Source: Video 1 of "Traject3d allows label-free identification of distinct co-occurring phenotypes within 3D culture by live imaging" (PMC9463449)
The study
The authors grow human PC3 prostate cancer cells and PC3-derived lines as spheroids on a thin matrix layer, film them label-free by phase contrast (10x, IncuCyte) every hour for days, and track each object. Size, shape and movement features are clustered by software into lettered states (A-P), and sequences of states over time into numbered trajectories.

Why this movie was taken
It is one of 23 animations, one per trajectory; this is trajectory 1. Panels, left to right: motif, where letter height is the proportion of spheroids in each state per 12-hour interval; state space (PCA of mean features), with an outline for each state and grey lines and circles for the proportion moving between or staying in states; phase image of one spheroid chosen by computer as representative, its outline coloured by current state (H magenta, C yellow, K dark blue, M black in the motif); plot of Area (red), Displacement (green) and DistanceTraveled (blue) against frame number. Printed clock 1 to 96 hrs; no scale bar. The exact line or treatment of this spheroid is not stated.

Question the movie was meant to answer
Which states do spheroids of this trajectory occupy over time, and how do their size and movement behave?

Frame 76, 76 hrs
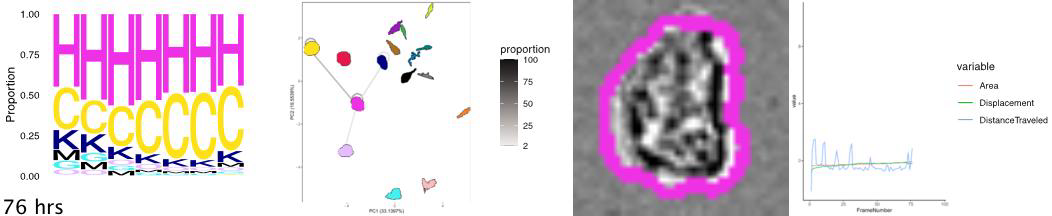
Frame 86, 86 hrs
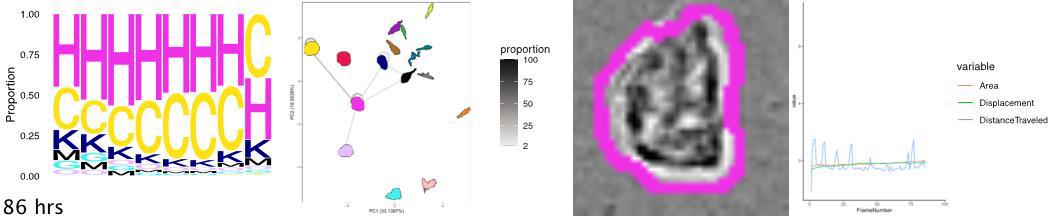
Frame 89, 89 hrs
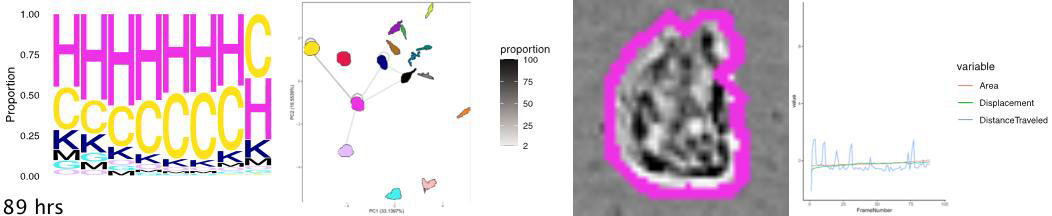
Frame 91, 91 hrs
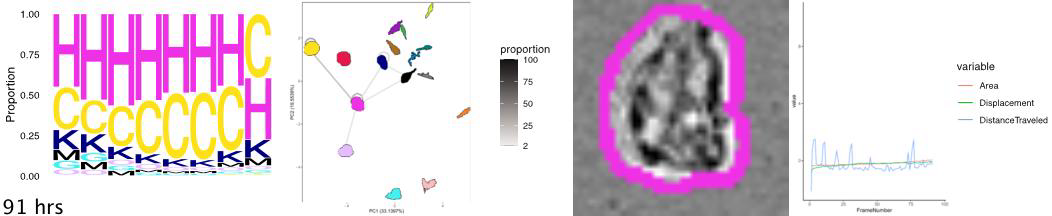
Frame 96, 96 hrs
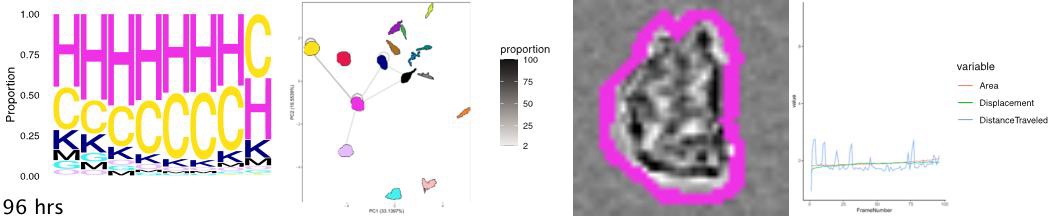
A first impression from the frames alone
A bright spot appears in one corner at 88 h and persists beside a displaced rim. After about 87 unchanged hours, a bright spot appears inside the dark corner and stays to the end, with a more prominent dark spot beside it and the nearby rim broken or shifted outward. It is seen both when the neighbouring marks are separate (89 h) and when they merge toward a bar (90 and 93 h), so a focus change alone explains it poorly. A bleb or vacuole, the death of one cell, reawakening of a quiescent cell, an arriving particle or breakdown of a fragment would all fit. It is the best sign in the movie that part of the object can still change.

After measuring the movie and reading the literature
A late spot in an otherwise frozen object
One object, shown as the typical example of a slow cancer spheroid, keeps the same internal pattern for days, so it may not be a growing spheroid, and near the end one corner about 3 micrometres wide turns bright; what that spot is cannot be told.

The object chosen to represent trajectory 1 hardly behaves like a growing spheroid. With equal discs, its internal pattern correlates 0.95 over 72 hours (8 pairs, 0.90-0.96). The five other objects opened (trajectories 2, 4, 5, 6, 20) give medians of 0.25-0.47. Four of those five grow and one shrinks; this one changes its outline by 3%. Cells were plated as single cells about four hours before imaging, yet this angular body is already some tens of micrometres long at hour 1. I infer debris or a clump dead from the start, but nothing tested whether it is alive, and a quiescent clump remains possible.

Against that background the reported corner change is real: 1 event, in 1 object, in 9 of 9 frames from 88 to 96 h. Its focus-corrected brightness never exceeds 22 in the first 80 frames and is 91-158 from 88 h. Eight held-out earlier blocks never exceed 21 anywhere inside; the last block is 121 at the corner and at most 20 away from it. Earlier frames at matched focus lack it, and injected spots of similar strength are found at 12 of 12 other places. The corrected signal already exceeds all earlier frames at 84-87 h, so the change seems to start about four hours before the reader's time. Without correction only the step at 88 h stands out. A dark neighbour deepens; the adjacent rim appears to move out by about 1 um, but this is near the noise.

The spot is about three camera pixels across, so its nature was not seen. Local swelling, blistering or decay is my first choice (about 45%), because it seems to grow in place and the rim may shift. A particle that settled and stuck is close behind (about 33%): the main step is abrupt, and the search for an approaching particle covered only about half of the neighbouring window. One live cell blebbing, dying or waking is possible (about 12%), with no supporting movement.

Supplementary Fig. 11A prints the object at 84 and 96 h, so the difference is visible but unremarked. Supplementary Fig. 10 stops at 76 h and 12A shows only state transitions. Artefact objects in tracking are known (PMC9645660), as are blebbing and swelling at cell death in prostate lines (PMC6994697). What remains is a small, single, unresolved event. The practical point, from this one case, is that choosing a representative by state sequence can pick an internally frozen object; how many of trajectory 1's members are like it was not counted.

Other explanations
1. A small particle or cell fragment that settles and sticks: about 33%. For: small, round, abrupt step at 88 h, and the gradual part depends on focus correction. Against: apparent in-place rise from 84 h and possible rim shift. No approaching particle was recognised, but the search covered only 55% of the neighbouring window, had no particle control, and its typical residual was somewhat higher in frames 70-96 (median 24) than before (14), though the maximum was not (47 against 53). This rival is therefore not excluded.
2. Bleb, death or renewed activity of one live cell in a quiescent clump: about 12%. For: such changes occur in prostate lines (PMC6994697). Against: nothing else moves. Untested.
3. Tilt or breakage of a solid fragment: about 7%. Against: flank and remaining texture unchanged.
4. Focus, alignment, overlay or display artefact: about 3%. Against: checks.

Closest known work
PMC9463449 (source, opened): same object and frames; the corner event is not described.
PMC9645660 OrganoID (passages opened), the nearest other paper: bubbles, debris and dust are artefacts a single-organoid tracker should leave out. Differs: no texture-persistence test and no late local change in the passages read.
PMC6994697 (passages opened): label-free blebbing and swelling in dying single prostate cells. Differs: treated single cells, quantitative phase, caspase and PI readouts.
PMC10563152 (abstract only): label-free detection of apoptotic bodies.
What is left as new: only that this one representative object is internally frozen and that one corner changes late.

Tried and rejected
Focus change as the cause: rejected. General drift: rejected, no comparable step elsewhere. Exact start at 88 h: replaced by about 83-84 h, with the caveat that this needs focus correction. Neighbourhood maximum instead of fixed pixel: less clean, reaching 135 before 80 h against 143-185 late. A second bright mark on the rim: not accepted, similar transients near 6 and 57 h. Outer-edge crossing beside the spot: unreliable, sometimes caught the spot. A shared late event with trajectory 4, which looks coarser at 88 h: contrast shows no step. Reading spike times from the blue curve: calibration failed, not used. First texture test with unequal discs: repeated with equal discs. The outline is yellow (state C) in 1 of 96 frames, frame 65, so it is not H throughout. Five searches found no direct match.

